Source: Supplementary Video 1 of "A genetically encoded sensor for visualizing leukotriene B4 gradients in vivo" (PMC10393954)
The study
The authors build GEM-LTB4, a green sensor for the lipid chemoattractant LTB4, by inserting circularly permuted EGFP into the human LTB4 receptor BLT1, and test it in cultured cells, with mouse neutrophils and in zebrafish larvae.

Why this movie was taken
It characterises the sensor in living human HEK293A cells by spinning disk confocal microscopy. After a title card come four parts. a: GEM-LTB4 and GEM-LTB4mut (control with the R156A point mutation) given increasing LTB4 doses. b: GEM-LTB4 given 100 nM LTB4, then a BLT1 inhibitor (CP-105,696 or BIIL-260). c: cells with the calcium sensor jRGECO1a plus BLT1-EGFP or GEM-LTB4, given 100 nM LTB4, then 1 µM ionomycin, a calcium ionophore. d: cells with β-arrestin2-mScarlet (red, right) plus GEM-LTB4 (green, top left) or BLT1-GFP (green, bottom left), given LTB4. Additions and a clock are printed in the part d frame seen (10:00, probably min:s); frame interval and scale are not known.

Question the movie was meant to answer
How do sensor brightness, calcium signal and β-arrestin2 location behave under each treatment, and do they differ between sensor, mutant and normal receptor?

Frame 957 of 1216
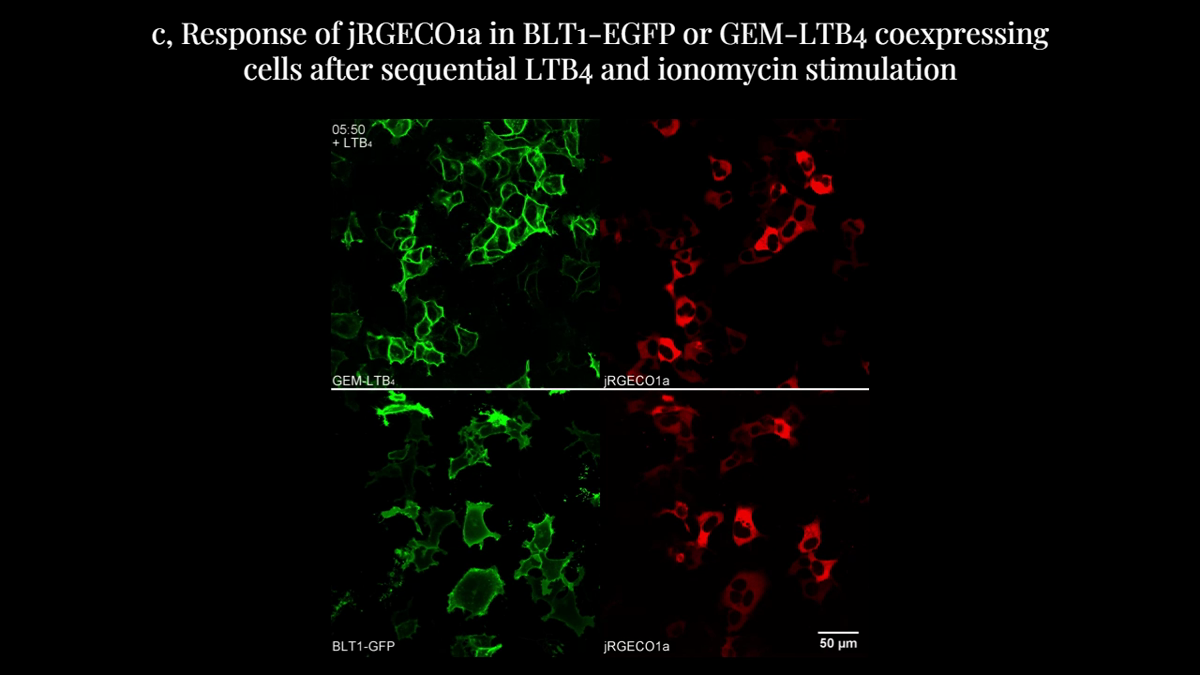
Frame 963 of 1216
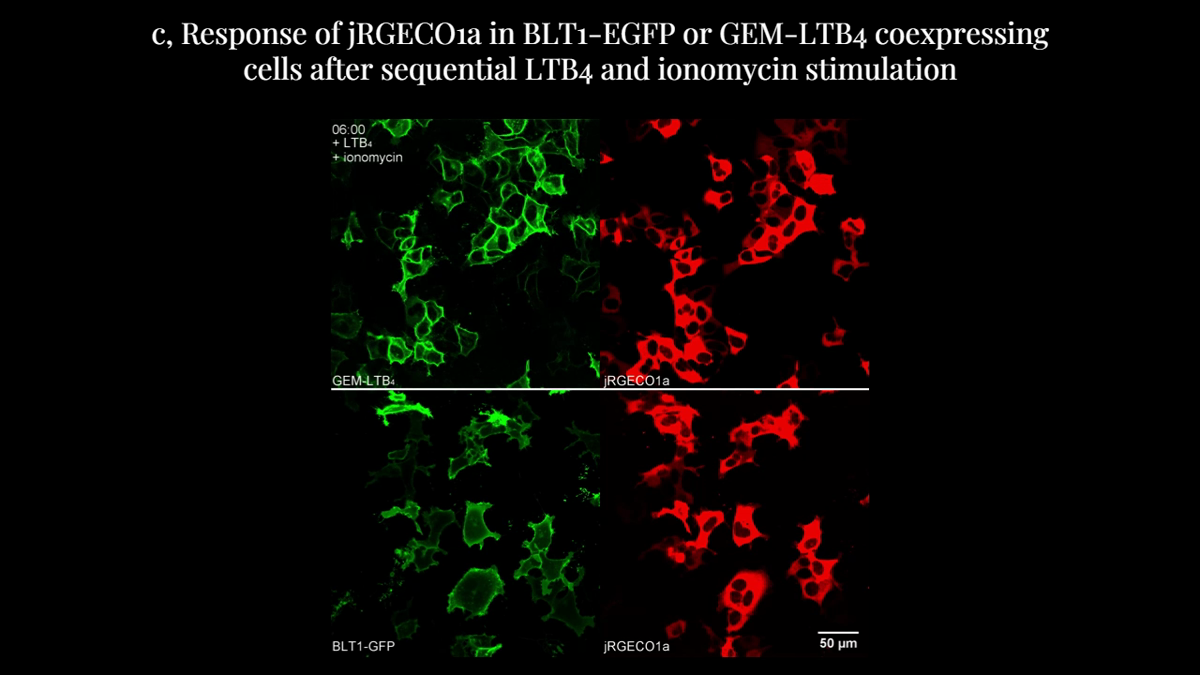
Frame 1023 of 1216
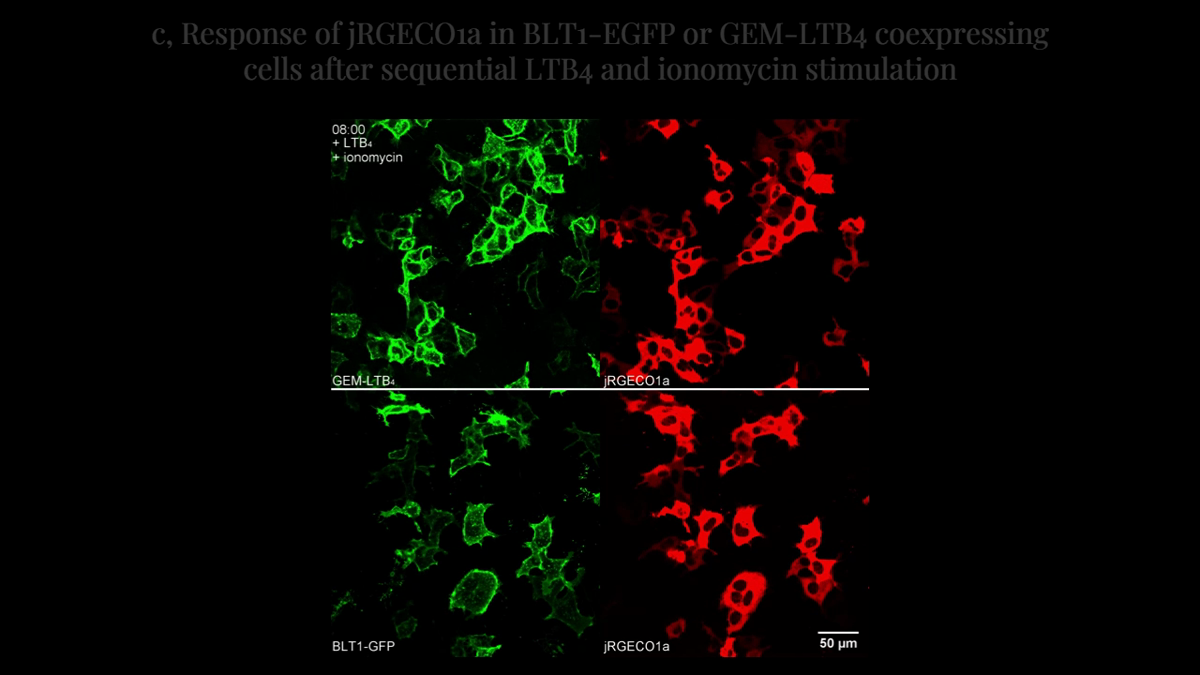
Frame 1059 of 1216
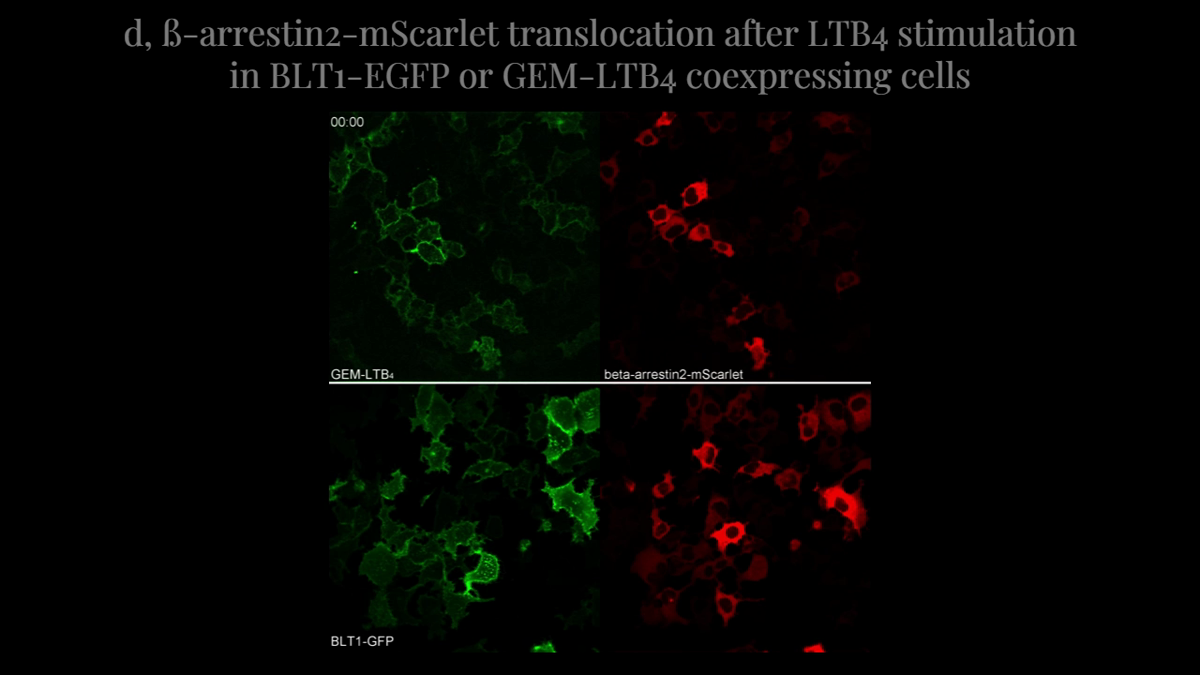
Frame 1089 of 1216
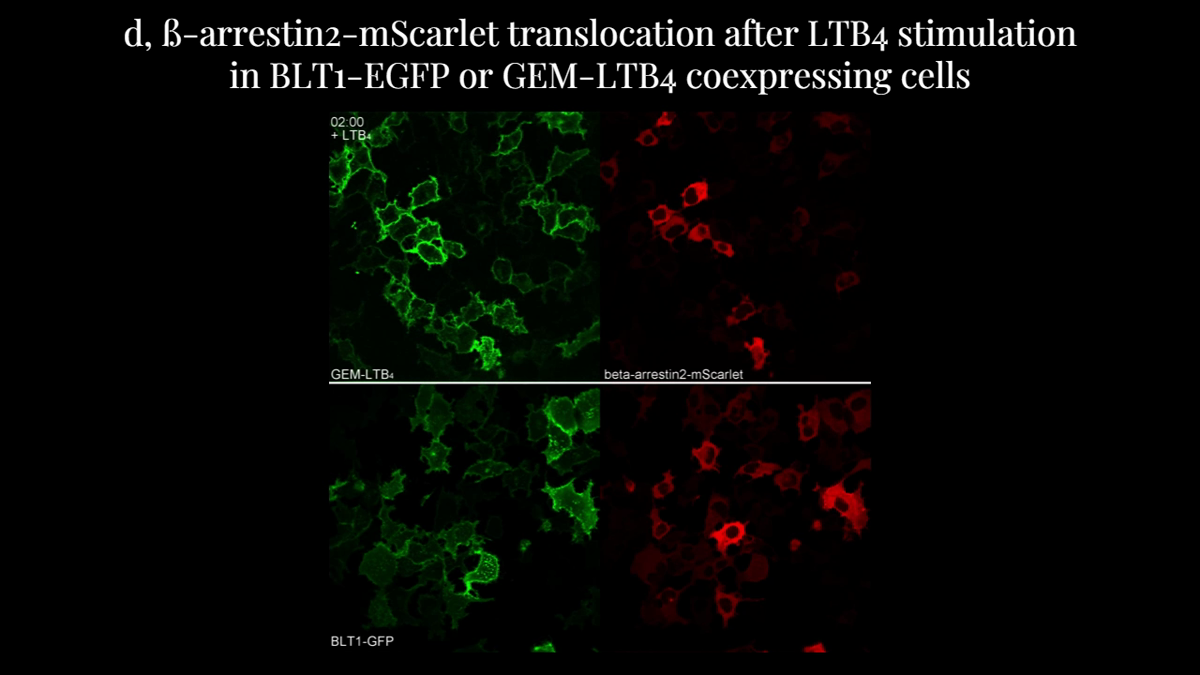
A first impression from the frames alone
Sustained calcium turns the smooth BLT1-EGFP sheet into a sharp rim with a speckled interior. Seen: BLT1-EGFP stays smooth through about four minutes of LTB4 and at the first ionomycin frame. From about 06:20-06:30 the outline sharpens and the cell face becomes grainy, increasingly so to 08:00. Known: high calcium can reshape cortical actin, deplete PIP2, trigger exocytosis and alter membrane traffic. Inference: the receptor may be gathering into membrane patches, folds or vesicles because of calcium rather than ligand. The delay of some twenty seconds or more behind the calcium jump suggests a downstream process. A focus shift caused by cell contraction is the main alternative.

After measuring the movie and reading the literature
Calcium flood turns smooth surface receptor speckled
About 20-30 seconds after a calcium ionophore was added to cells already given LTB4, the smooth fluorescence of the LTB4 receptor broke into spots in 3 of 8 cell patches that passed a strict test, which fits known calcium effects on cell membranes, but the cause and the nature of the spots were not tested.

First, what could not be tested: no field received ionomycin without LTB4, vehicle, or ionomycin without calcium, and there is no z-stack or membrane, ER or actin marker. Calcium as cause, and any mechanism, are inferences.

The observation is real. BLT1-EGFP is smooth through four minutes of LTB4 and the first two ionomycin frames; spots then appear across cell faces from 06:20-06:30. Of eight hand-chosen patches in the BLT1 field, three pass a strict test of both spot count and texture, seven pass at least one, and one passes neither. During LTB4 none of the eight passes both, and a mock step gives none. In the large flat cell spots go from 5 to 12 while summed receptor signal stays constant and the footprint shrinks 14%; its rim brightens, but that of a second measured cell does not. So speckling is confirmed, and a general sharp rim is not.

A focus shift is the obvious worry. Nuclear edges in the simultaneous red channel keep their sharpness as spots appear, and debris keeps its contrast. Contraction remains a likely contributor to the rim.

Timing supports a downstream process: red calcium jumps at 06:00 and spots follow 20-30 s later in the clearest cells. The brief calcium spike that LTB4 itself causes in the same cells leaves none that pass. Against too much confidence, LTB4-only part d has slow texture gains in a few patches (one of seven valid patches passes both). The GEM-LTB4 field looks speckled in flat cells by eye, but by count it is one of six, no better than its LTB4 window. I therefore do not claim the effect for the sensor.

What are the spots? Some lie over nuclei in the large cell, which suggests upper or lower membrane. Yet they are denser over cytoplasm in both measured cells, so internal vesicles or fragmented ER remain a serious rival. The nearest opened paper, PMC8371123, shows that ionomycin in HEK cells opens deep plasma-membrane compartments within 5-30 s, or triggers massive endocytosis without TMEM16F. PD-1 moves in the same setting in T cells, and ionomycin fragments neuronal ER. What is left as new is only that BLT1-EGFP becomes speckled.

The source paper does not report it: in Supplementary Fig. 4 the green insets end at 6 min, before onset, and ionomycin serves only as calibration. A side result, cause not tested: field brightness of GEM-LTB4 rose to 1.46 of its pre-ionomycin value, BLT1-EGFP to 0.98 (one field each).

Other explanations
1. Calcium-induced ER or secretory-pathway fragmentation, or other internal vesicles (about 25%). For: lower spot density over nuclei, perinuclear signal in GEM cells, ionomycin fragments ER in neurons. Against: some spots over nuclei.
2. Focus shift or contraction (about 12%). For: cells shrink 11-14%, and rim sharpening may come from this. Against: red nuclear-edge sharpness is steady through onset (large cell 0.299 at 06:00, 0.304 at 06:40, 0.309 at 08:00; four-sided cell 0.361, 0.349, 0.361; display near ceiling, so a modest test; the four-sided cell did step from 0.326 to 0.361 at ionomycin itself, before its spots); debris contrast steady (3.65 to 3.73); Perfect Focus fitted.
3. Clustering in a flat membrane through calcium, PIP2 or cortical actin (about 8%): not separable here.
4. Ligand-driven internalisation appearing late (about 4%). LTB4-only part d does show slow texture gains in a few patches, so slow ligand effects are not excluded; the abrupt onset argues against them in part c.
5. Bleed-through or compression (about 1%): green total does not step with red; spot pattern persists.

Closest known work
Nearest opened: PMC8371123 (passages). Ionomycin in HEK293 and other cells opens TMEM16F/dynamin-gated plasma-membrane compartments reaching microns inward, with expansion in 5-30 s; without TMEM16F, massive endocytosis. Same: HEK cells, ionophore, tens of seconds. Differs: dyes and capacitance, not a GPCR-EGFP. Left as new: only that BLT1-EGFP becomes speckled in such conditions.
PMC6345885 (opened, passages): ionomycin, membrane expansion, shedding, PD-1 internalisation without TMEM16F in Jurkat; HEK293 expansion.
PMC11362511 (opened, passages): calcium-driven surface proteome changes.
PMC2668765 (opened, passages): ionomycin fragments neuronal ER; it cites a HEK293 ER study (Pedrosa Ribeiro 2000), not opened.
PMC5140269 (abstract): calcium actin reset. PMC9312469 (abstract): calcium PIP2 clusters. Searches 22-29, 34, 37 found no report of BLT1 speckling after ionophore.

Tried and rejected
Claim that GEM-LTB4 speckles likewise: withdrawn as a counted result (1 of 6 versus 1 of 6 in the LTB4 window). Claim that GEM is slower: one strict-pass cell only. Claim that the rim generally sharpens: 1 of 2 measured cells. Whole-region texture: diluted by rims. One debris window was empty; one part d patch lay on text. Patches were chosen by eye after seeing the movie, so counts may be biased. Fish A23187 movie: unresolved.

